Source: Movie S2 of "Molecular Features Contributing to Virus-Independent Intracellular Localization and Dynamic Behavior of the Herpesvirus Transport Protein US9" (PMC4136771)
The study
US9 is a small tail-anchored membrane protein of herpes simplex virus, involved in carrying virus along axons. The authors tag it with fluorescent proteins and examine where it is in several cell types and in rat neurons, with and without infection, and using truncated or mutated forms.

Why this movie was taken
It is part of the live imaging of full-length US9 without virus. An MDA-MB-231 human breast cancer cell was transiently transfected with a plasmid for GFP fused to US9 (green) and imaged about 16 h later under a fluorescence microscope with a 100× objective. A single panel shows only part of the cell, an elongated protrusion. Frames were chosen from Movie S1; the authors added green and red arrows to follow arbitrarily chosen labelled vesicles. The clock at top right runs from about 0.7 to 27.3; its unit is not printed, but the paper gives under 30 s for this dataset. No scale bar is visible in the frames supplied.

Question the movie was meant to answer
How do GFP-US9-labelled vesicles behave over time in a cell containing no other viral proteins?

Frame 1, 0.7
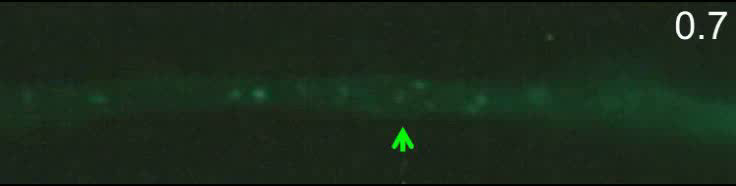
The protrusion of this MDA-MB-231 cell is a narrow transport corridor, and it carries GFP-US9 on discrete membrane carriers. US9 is a tail-anchored protein: a C-terminal hydrophobic segment sits in the membrane and the rest faces the cytosol. Other work places it near the trans-Golgi network, in endosomes and at the plasma membrane (PMC5678071). How it helps virus enter and travel along axons is disputed: some studies have it binding a kinesin, others have it acting earlier, in assembly and sorting (PMC9866217). In such protrusions microtubules usually run lengthwise, so kinesins and dynein can haul vesicles in opposite directions, with pauses between runs; neither tracks nor motors are labelled here.

With no other viral protein present, the experiment asks whether US9-bearing vesicles travel using the host's machinery alone. Movement would show that the rest of the virus is dispensable, but not that US9 itself recruits the motor, since it could be riding vesicles that already move.

At 0.7 about a dozen puncta are scattered along the process, some in close pairs, so US9 is already on many separate carriers; the arrow picks out one of the fainter ones. Their unequal brightness probably reflects different US9 loads, carrier sizes or depths of focus. The diffuse signal between them, stronger toward one end, may be plasma membrane, unresolved vesicles or out-of-focus cytoplasm. One frame cannot tell moving carriers from parked ones.

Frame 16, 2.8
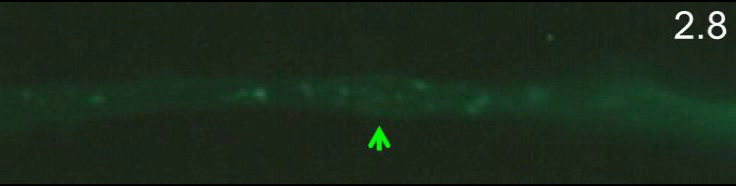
Carriers in the same stretch of the protrusion are behaving differently: most are parked while a few move. The arrowed spot probably held two overlapping vesicles at the start. It stretches by 1.4; by 2.1 a weaker punctum remains at the starting place, while a faint one lies further along the process, near the arrow and away from the end with stronger diffuse signal. The arrow barely advances again by 2.8, when its vesicle is almost lost in the haze. That fits a short motor-driven run away from a held partner, followed by a pause, though the travelling vesicle may have left focus or blurred, so the latest part of its path rests largely on the arrow.

The dimmer member of the bright pair edges away from its partner, then returns and lies closer to it at 2.8, while the partner holds still. Such back-and-forth could reflect opposing motors or loose tethering. Near the end of the process away from the diffuse signal, a dim second spot also separates from a parked one. Because neighbouring puncta stay put, drift of the whole cell cannot explain these shifts. The parked carriers are probably tethered or between runs.

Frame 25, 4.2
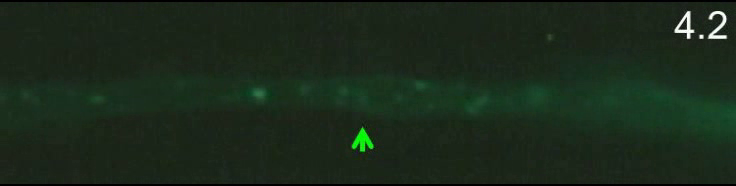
GFP-US9 carriers are moving in opposite directions within the same stretch of protrusion, with no other viral protein present. By 3.5 the arrowed vesicle is visible again as a faint punctum, further from the end with stronger diffuse signal, and by 4.2 it has advanced a smaller step toward a parked neighbour. Its reappearance close to the arrow supports the path that earlier rested mostly on the arrow, and the shrinking steps suggest a run slowing toward a pause.

The dimmer member of the bright pair goes the other way, closing on its stationary partner until the two can no longer be separated at 4.2. They may have docked, fused or simply overlapped; only later separation would rule out fusion. Two directions of travel among parked carriers argue against flow or cell drift, and probably reflect kinesin and dynein working along shared microtubules, although diffusion could contribute to such short steps.

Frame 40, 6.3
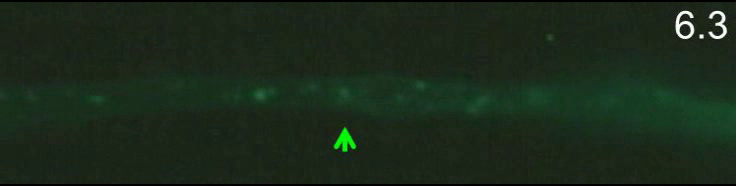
The arrowed GFP-US9 carrier pauses, then resumes its run in the same direction and reaches the parked carrier ahead of it. It barely shifts between 4.2 and 4.9, which supports the earlier reading of a run slowing to a pause. It then edges forward by 5.6 and takes a larger step by 6.3, when it can no longer be separated from its neighbour. Stop-and-go travel that keeps its direction fits a motor re-engaging its track better than free diffusion. The two carriers may be docking, fusing or passing at different depths.

On the far side of that parked carrier, another punctum creeps the opposite way, towards it, mostly before 5.6. The parked one stays put between them, probably tethered. Near the end of the process away from the stronger diffuse signal, an unmarked vesicle leaves its neighbour and moves outward in successive steps until it reaches the edge of the view by 6.3, so movement is not limited to the carrier chosen by the authors.

The bright carrier that had merged with its dimmer partner shows a faint shoulder at 6.3, on the side facing the arrowed vesicle. This could be the partner emerging, but it is too weak to rule out fusion.

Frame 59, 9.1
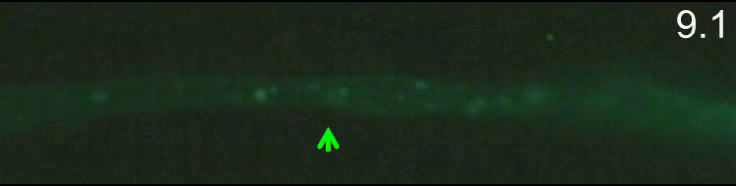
Two GFP-US9 carriers now appear to pass parked neighbours rather than merge with them. By 7.0 the arrowed carrier's joint spot with its parked neighbour has lengthened, and by 7.7 it has two lobes: the parked carrier in place, and a dimmer one emerging on the far side, in the original direction of travel. That argues against fusion, although brief docking remains possible. It then moves on in uneven steps to 9.1 as a weak, diffuse spot, consistent with stop-and-go transport.

At the bright carrier, the faint shoulder becomes a separate punctum on the side facing the arrowed vesicle. If this is the dimmer partner, it has crossed over while still moving in its own direction, so "absorbed" was too strong; a different vesicle coming into focus is the alternative.

Nearer the end with stronger diffuse signal, an unmarked vesicle comes away from an elongated pair by 8.4 and has moved further toward that end by 9.1, opposite to the arrowed one, while the pair stays behind. Passing probably reflects parallel microtubules or motors sidestepping obstacles, as shown for other vesicles (PMC5482975), while the parked carriers remain held.

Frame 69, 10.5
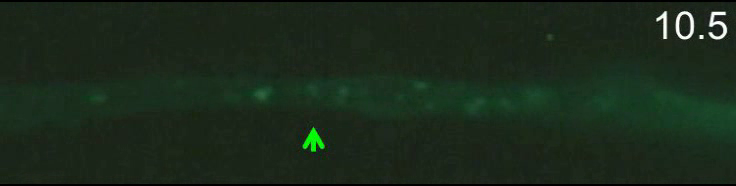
The arrowed GFP-US9 carrier pauses and then makes another short run in its original direction, reaching a vesicle ahead of it. Its own faint spot hardly moves through 9.8, with an elongated neighbour just beyond. By 10.5 that spot has gone and the neighbour has become a brighter, compact punctum under the arrow, about midway between the parked carrier it had passed and the bright carrier. The two vesicles have most likely overlapped; docking or fusion cannot yet be told from that, and better focus of the neighbour could add to the brightness.

The small punctum beside the bright carrier holds its distance through 9.8, then draws back against it by 10.5. This weakens my earlier reading of a vesicle passing in one sustained direction: it now looks more like back-and-forth movement around a held partner, from opposing motors, loose tethering or confined diffusion. Renewed contact does not show fusion. Most other carriers stay put, including the vesicle that had just left its pair near the diffuse end, so these shifts remain local to individual vesicles.

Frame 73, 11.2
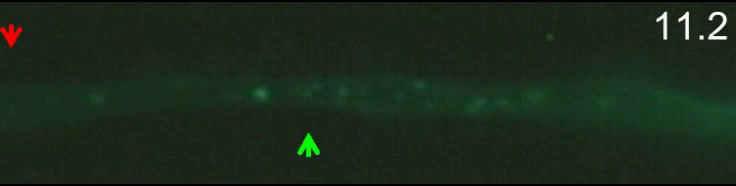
The punctum at the arrow probably held two overlapping GFP-US9 carriers rather than one. By 11.2 it has resolved into two weaker spots, and the arrow follows the one slightly ahead in the original direction. This favours the earlier idea that the tracked carrier reached another vesicle and is now edging past it, as it did with its first parked neighbour. Splitting of one carrier or a change in focus remains possible, because both spots are near the limit of detection.

Beside the bright carrier, the small companion can no longer be separated and the pair becomes a single compact spot, continuing the approach seen by 10.5. They have separated before, so overlap or brief docking is as likely as fusion.

A second arrow now marks a very faint spot at the end of the process away from the stronger diffuse signal. A vesicle may be entering there, but its direction is not yet known. Most other carriers remain parked.

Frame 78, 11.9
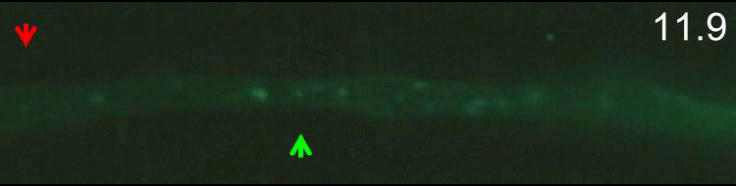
Two tracked GFP-US9 carriers now appear to travel in opposite directions at once. The first arrowed vesicle pulls further ahead of the spot it had overlapped, which stays nearly in place, so the gap between them widens. This strengthens the reading that one carrier reached another and moved past it; a single vesicle splitting remains possible, but a focus change alone explains the widening less well. The newly marked vesicle steps inward, toward the end with stronger diffuse signal, and the step is larger. Its spot barely exceeds background, so that run depends heavily on the authors' arrow. Opposed runs would fit host kinesin and dynein, though neither is labelled.

The bright carrier lengthens slightly on the side away from the first arrowed vesicle. If this is its companion re-emerging, it has shifted back to the side where it began, favouring local back-and-forth movement over fusion. Most other carriers remain parked.

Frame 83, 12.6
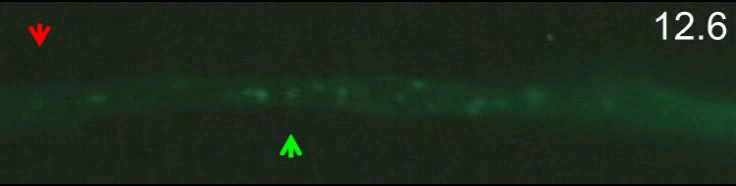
The two tracked GFP-US9 carriers keep moving in opposite directions, while the bright carrier's companion separates from it again. The first arrowed vesicle advances toward the bright carrier as a faint but visible punctum, leaving the spot it had overlapped almost in place. A second widening of that gap favours one mobile vesicle passing a held one, probably motor-driven, although a vesicle that split could also separate this way.

The bright carrier has drawn out into two lobes, a brighter one in place and a dimmer one on the side away from the arrowed vesicle. Its peak weakens as the second lobe appears, as expected if two overlapping carriers are moving apart. This supports local back-and-forth movement over lasting fusion, though a stretched or dividing membrane could look similar.

The second arrow moves inward again, toward a parked carrier, but its vesicle is barely above background. Most other carriers stay put, so these movements remain individual.

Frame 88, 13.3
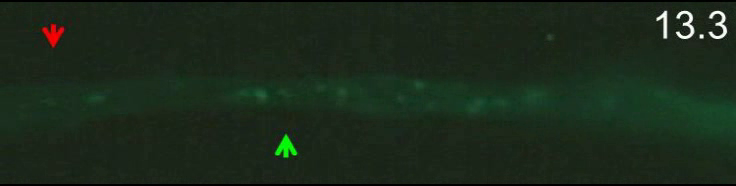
The inward-moving GFP-US9 carrier now shows a faint spot of its own beneath the second arrow, one step closer to the parked carrier ahead. This strengthens the case for a real inward run, which until now rested almost entirely on the authors' tracking, although the signal is still barely above the haze. The first arrowed vesicle steps the opposite way and narrows its distance to the bright carrier. The vesicle it had overlapped creeps a little in the inward direction, so the widening gap between them is not entirely the traveller's doing, though the traveller covers most of it. Opposed movements therefore continue along one process, as expected if host kinesin and dynein share its microtubules.

The bright carrier's dimmer lobe reaches further out on the side away from the first arrowed vesicle, while its brighter end holds position. This fits the companion moving off from a held partner, but a pulled-out membrane tubule would also look like this, since no dark gap separates them. Most other carriers remain parked, so transport is still selective for individual vesicles.

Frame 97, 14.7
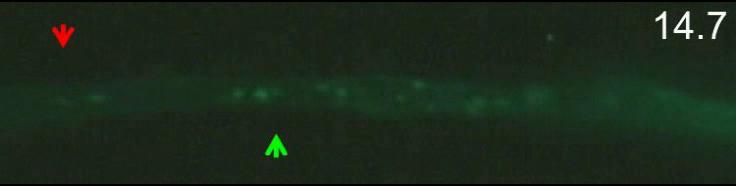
The bright carrier's companion now breaks clear as a separate GFP-US9 vesicle. By 14.0 a dip divides it from the bright carrier, and by 14.7 a dark gap separates two compact puncta. The membrane-tubule reading from 13.3 is therefore weaker, although a tubule that has just been cut would leave the same result. The bright carrier holds its place, so its companion is the one moving, and its successive outward steps look more like a short directed run than the earlier back-and-forth.

The first arrowed vesicle moves the same way, closing on the bright carrier from the other side until it is only a faint shoulder at 14.7. It may pass this parked vesicle as it seemed to pass others, or stop there.

The inward-moving vesicle barely shifts by 14.0, then takes a larger step toward its parked neighbour, still very faint. Opposed, stop-and-go movement thus continues, probably on host motors.

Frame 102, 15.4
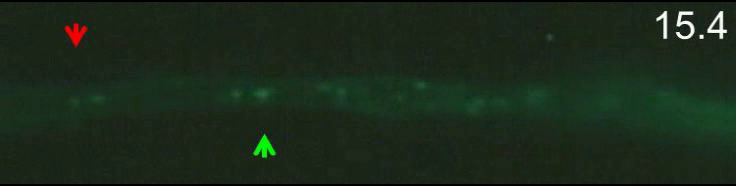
The two tracked GFP-US9 carriers each take another step in opposite directions and reach or approach a parked neighbour. The first arrowed vesicle closes almost the last of its distance to the bright carrier. Its faint shoulder is drawn into that spot, which is not clearly brighter at its peak; the total signal of spot plus shoulder stays about the same, as expected if a labelled vesicle has moved in against it but does not yet overlap it fully. Whether it docks, fuses or passes will show only if it reappears on the far side, where the separated companion could be mistaken for it.

The inward-moving vesicle is now a distinct punctum directly under its arrow, with the gap to the parked carrier ahead clearly narrower. This is the best support so far for its inward run, probably because it has come into better focus. The parked carrier itself hardly shifts.

The bright carrier's companion barely moves, so its outward run has slowed or paused, consistent with intermittent transport on host motors.

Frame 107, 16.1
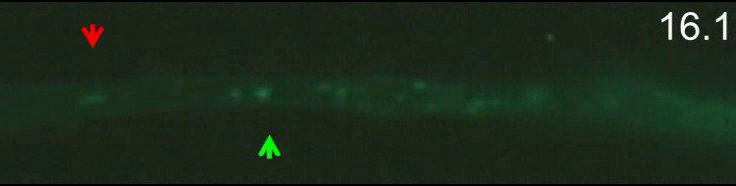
The inward-moving GFP-US9 carrier takes another step and catches up with its parked neighbour, so two separate puncta become one elongated spot beneath the arrow. The far edge of this spot stays where the parked carrier was, while the trailing punctum has left its old place. It was therefore the mobile vesicle that closed the gap, probably pulled by a host motor. The elongated shape fits two overlapping vesicles; docking, fusion or passing cannot yet be told apart, though earlier carriers came apart again after similar contacts.

The first arrowed vesicle still cannot be separated from the bright carrier, which is now more compact and somewhat brighter at its peak, as full overlap would give. The authors' arrow shifts slightly back toward the end with stronger diffuse signal; a small reversal is possible but unproven, and a stall fits equally well. The departed companion remains paused.

The unmarked vesicle that had run toward the diffuse end and parked there now turns back, stepping toward the pair it had left. Reversal of a single carrier fits opposing motors acting on it in turn.

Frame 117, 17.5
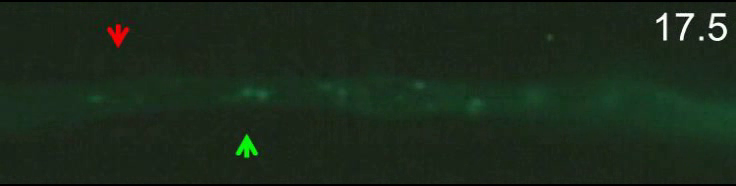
The first arrowed GFP-US9 carrier may slip past the bright parked carrier and resume its original direction. By 16.8 the bright spot stretches toward the departed companion, which is still in place, and by 17.5 it has two lobes: one held where the bright carrier was and one ahead, above the arrow. This makes a lasting stall at 16.1 less likely and argues against permanent fusion. But the companion's separate punctum has vanished by 17.5, and the leading lobe is brighter than the companion was alone, so the companion has probably stepped back and overlaps the arrowed vesicle there.

The inward-moving carrier may also have passed its neighbour. Their elongated spot becomes compact at 16.8, while the arrow jumps well ahead by 17.5 with no clear punctum beneath it. A faint spot does appear further ahead of the arrow, so another vesicle may be present and the marked run is provisional.

Nearer the diffuse end, the returning unmarked vesicle rejoins its pair. By 17.5 the elongated group has become one compact, clearly brighter spot, from overlap, docking or fusion. Parked carriers thus do not block this two-way, probably motor-driven traffic.

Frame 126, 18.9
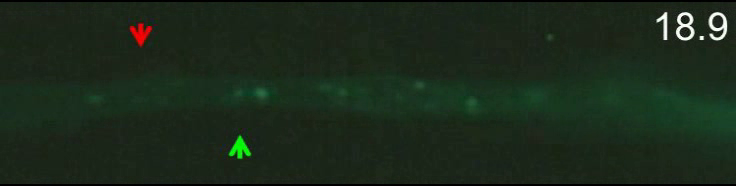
A GFP-US9 carrier has left the bright parked carrier behind, followed by the first arrow. The joint spot keeps its two lobes through 18.2; by 18.9 the dimmer lobe has moved on in the original direction and a clear gap separates it from the brighter one, which holds its place and brightens by about a third at its peak. That brightening suggests that two mobile vesicles parted, one running outward and the other falling back onto the bright carrier. The runner is closer in brightness to the companion than to the dimmer first arrowed vesicle, so the arrow may now follow the companion; focus also alters brightness, and the frames cannot settle it.

The inward-moving carrier appears to continue the opposite way, with a shorter step by 18.2 and a longer one by 18.9, each over a faint spot barely above the haze. A second faint, unmarked spot runs inward ahead of it, so two vesicles seem to be travelling this way. The neighbour that the marked one may have passed is still in place, as expected if that vesicle stayed tethered.

The group near the diffuse end stays compact and bright, edging slightly outward.

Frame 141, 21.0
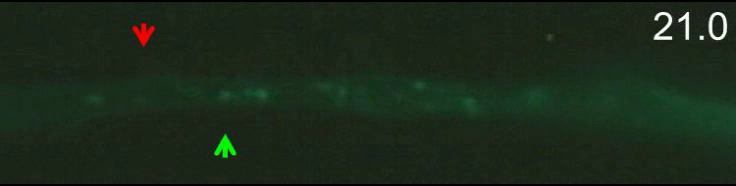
The GFP-US9 carrier under the first arrow keeps travelling away from the bright parked carrier in its original direction, so its escape was a sustained run rather than a brief wobble. It advances a little by 19.6, takes its longest step by 20.3, when its spot is drawn out along the process, and a shorter one by 21.0, when it is compact again. Stretching during the fastest step fits blur from a vesicle moving during the exposure, probably pulled by a host motor, though a deformed membrane could look similar.

By 21.0 the bright carrier has dimmed and a weaker spot lies beside it, in the gap behind the departing vesicle. This fits the second mobile vesicle of the earlier joint spot emerging again, whether companion or original traveller; a fragment left behind is also possible.

The inward-moving carrier barely advances and its faint spot stays under the arrow, so it has paused. The unmarked vesicle ahead of it does not: its faint signal advances in every interval, crosses the level of a parked spot, and by 21.0 approaches the first arrowed vesicle head-on. Two vesicles moving in the same direction, one paused and one running, show that the pause belongs to the individual carrier.

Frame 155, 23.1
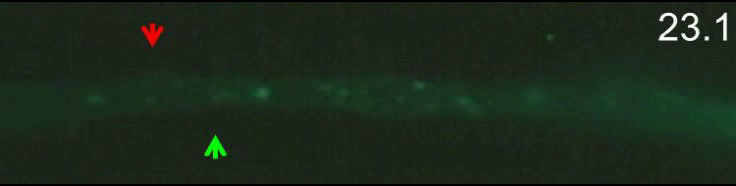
The small vesicle beside the bright carrier swings back into it while the GFP-US9 carrier under the first arrow slows and its spot spreads. At 21.7 the weak spot beside the bright carrier is still separate, but by 22.4 the two form one elongated spot, compact and brighter by 23.1. Regained brightness fits two labelled vesicles overlapping again, so a stationary fragment left behind, as considered at 21.0, is less likely. Refocusing could add to the brightness, and fusion is untested.

The first arrow makes only short steps in its original direction, and the spot becomes a streak by 22.4 that is barely above the haze at 23.1. The unmarked vesicle that was approaching from the other side can no longer be seen separately, so the streak is probably the two vesicles meeting, although defocus could also contribute.

The inward-moving carrier stays paused through 22.4, then its faint spot and its arrow step forward together by 23.1. Such restarts probably reflect host motors re-engaging.

Nearer the diffuse end, the compact group lengthens and resolves into two: a brighter vesicle easing outward and a dimmer one held behind. An apparently merged group can therefore come apart again.

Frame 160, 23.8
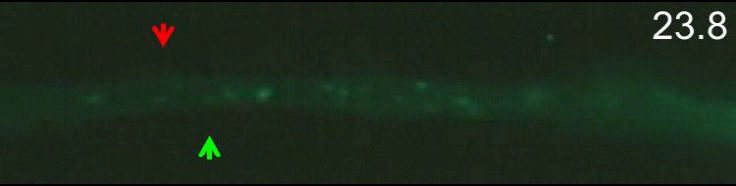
The inward-moving GFP-US9 carrier makes a second consecutive step, and its own signal again moves with the arrow. A faint spot leaves its place at 23.1 and reappears slightly drawn out under the new arrow position, while another dim spot just ahead hardly shifts. This is better support for a real run, probably a re-engaged motor, although the spot remains barely above the haze.

The first arrow takes only a short step the opposite way, so the two tracked carriers are closing on each other. The streak near it has resolved into a clearer spot nearer the bright carrier and a weak trace close to the arrow. That favours two vesicles separating over simple defocus. They may be the first arrowed vesicle and the unmarked one that had approached it head-on; which of them the arrow now follows is uncertain.

The bright carrier holds its place but lengthens slightly toward the diffuse end, perhaps its overlapping companion shifting again. Nearer that end, the brighter unmarked vesicle continues to ease away from its held partner, while most other carriers stay parked.

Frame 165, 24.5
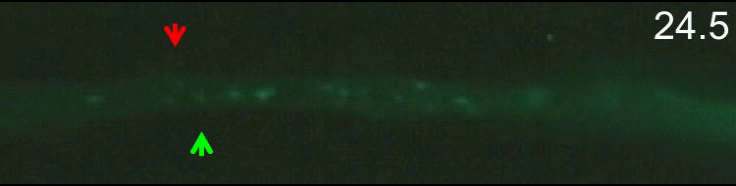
The two tracked GFP-US9 carriers keep closing on each other, and for once both have their own clear signal at the arrows. The first arrow's vesicle sharpens from a weak smear into a small punctum a step further in its original direction. The clearer spot behind it becomes more compact and edges the other way, toward the bright carrier. Their gap widens from both sides, which supports two separate vesicles. The trailing spot is about as bright as the carrier under the arrow was before the streak, and the leading one is dimmer, so the earlier traveller may have turned back while the arrow went with another vesicle; focus could also explain the difference.

The inward-moving carrier takes a third consecutive step, again with its dim spot shifting alongside the arrow, while the other dim spot just ahead hardly moves. Repeated steps in one direction fit a sustained run on a host motor better than random wobble, and the stationary neighbour rules out drift of the process.

The bright carrier now has a distinct shoulder on the side facing the diffuse end, probably a small vesicle emerging from overlap there. Its stationary core again looks like a held carrier around which others come and go.

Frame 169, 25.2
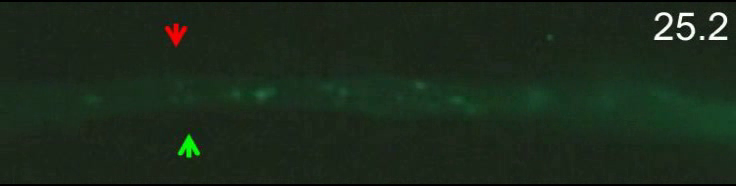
The two tracked GFP-US9 carriers have almost met, each still moving in its own direction. The first arrow's vesicle takes its longest step of the last few intervals and its faint punctum shifts with the arrow, so a host motor has probably re-engaged after a slow phase. The dim spot of the inward-moving carrier also advances, by a smaller amount, although its arrow hardly moves. The spot therefore shows a fourth consecutive inward step that the arrow alone would miss. The dim spot just ahead of it barely shifts, so the process itself is not drifting.

A narrow gap still separates the two carriers at a similar level across the process. Whether they pass, overlap or stall should show whether they run on separate tracks, which are unresolved here. Both remain near the limit of detection. The bright carrier holds its place and keeps its shoulder, and the clearer spot beside it shifts only slightly, so the vesicle ahead is separating from that spot mainly by its own motion.

Nearer the diffuse end, the brighter unmarked vesicle speeds up in the first arrow's direction, and a gap begins to open between it and its held partner.

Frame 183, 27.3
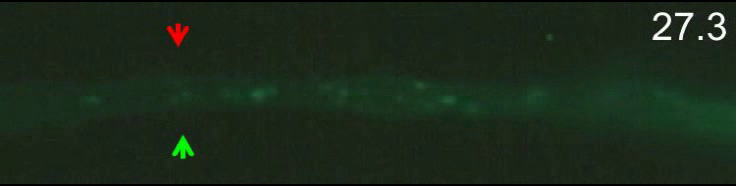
The two tracked GFP-US9 carriers draw closer but do not pass before the movie ends, so whether they run on separate tracks stays open. The first arrow's vesicle does nearly all the closing: its dim punctum steps forward in its original direction by 25.9 and a little more by 26.6. The inward-moving carrier's spot stays in place although its arrow creeps forward, so its run has probably paused. The picture at 27.3 repeats the one at 26.6, so it cannot show whether anything stopped.

The unmarked vesicle nearer the end with stronger diffuse signal makes a clear run in the first arrow's direction, leaving its partner held and a wide gap between them. Mobility is therefore not limited to the vesicles the authors chose. The clearer spot beside the bright carrier weakens and smears, from movement or defocus, while the shoulder on the carrier's other side remains.

Over this movie, US9-bearing vesicles make short, stop-and-go, bidirectional movements among parked ones without other viral proteins. Host motors probably drive them, but whether US9 recruits those motors is untested here.

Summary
GFP-US9 sits on separate membrane carriers in a narrow protrusion of this cell. Most stay parked throughout, while several move individually, probably hauled by host kinesin and dynein along unlabelled microtubules. The first tracked vesicle leaves a held spot at its starting place by 2.1, seems to pass one parked carrier (6.3–7.7), meets and leaves a second vesicle (10.5–12.6) and merges optically with the bright carrier (15.4–16.1). Either it or the bright carrier's companion then runs on (18.9–21.0). A second vesicle, marked from 11.2, travels the opposite way, appears to pass a parked neighbour by 17.5, pauses (18.9–22.4) and restarts. A faint unmarked vesicle runs ahead of it in the same direction (17.5–21.0) and probably meets the first arrow's vesicle around 22.4. Another unmarked vesicle leaves a pair toward the diffuse end (8.4–9.1), parks, returns and rejoins it (16.1–17.5); a vesicle then leaves that group the other way, slowly at first and clearly by 25.2–26.6. Small vesicles repeatedly join and leave the bright carrier. By 26.6, the last new image, the two tracked vesicles lie close together without having passed. Identity is uncertain after overlaps, and the arrows may have changed vesicle at 17.5 and 22.4. The frames do not show which end leads to the cell body, so "inward" only meant toward the stronger diffuse signal.

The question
The movie answers partly. Without other viral proteins, GFP-US9 vesicles make short, stop-and-go movements in both directions among largely stationary ones, and single vesicles can reverse. The companion's separation (12.6–14.7), the opposed runs (13.3–15.4), the unmarked vesicle's excursion and return (8.4–17.5) and the late departure (by 26.6) show this best. Movie S1 of the same cell, sampled about twice as often, shows the inward runs as continuous tracks, so they do not rest on the arrows alone. Neighbours holding position rule out whole-process drift. Host machinery is therefore probably sufficient to move these membranes. The movie does not show that US9 causes the movement, which motors act, or what the membranes are. It covers one cell under 30 s, probably overexpressing US9, with faint vesicles and no scale for speeds.

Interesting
1. Parked carriers stay put while others travel beside them. They may be tethered to actin, ER or the plasma membrane, or lack active motors. I am confident of the parking, not its cause. Co-imaging microtubules, actin and ER, with mild depolymerisation of each, would test this.

2. Vesicles meet and usually separate again, notably at the bright carrier. This could be passing on parallel tracks, as off-axis movement around obstacles allows other vesicles to do (PMC5482975), or brief docking with cargo exchange. I am confident that they separate, but unsure about identity and contact. Photoconverting one vesicle's US9 and following it in two colours or 3D super-resolution would distinguish them.

3. One vesicle moves toward the diffuse end, parks for about six clock units, and returns to its group; a brighter vesicle later leaves that group in the opposite direction. Parking therefore looks reversible, and a carrier can change direction. Purified kinesin and dynein on one vesicle can produce runs, pauses and reversals without other regulators (PMC10662051), but this movie does not show which motors act. I am confident of the excursion and the departure, not that the same membrane made both. Longer, faster imaging with a second membrane marker, plus acute kinesin or dynein inhibition, would test this.

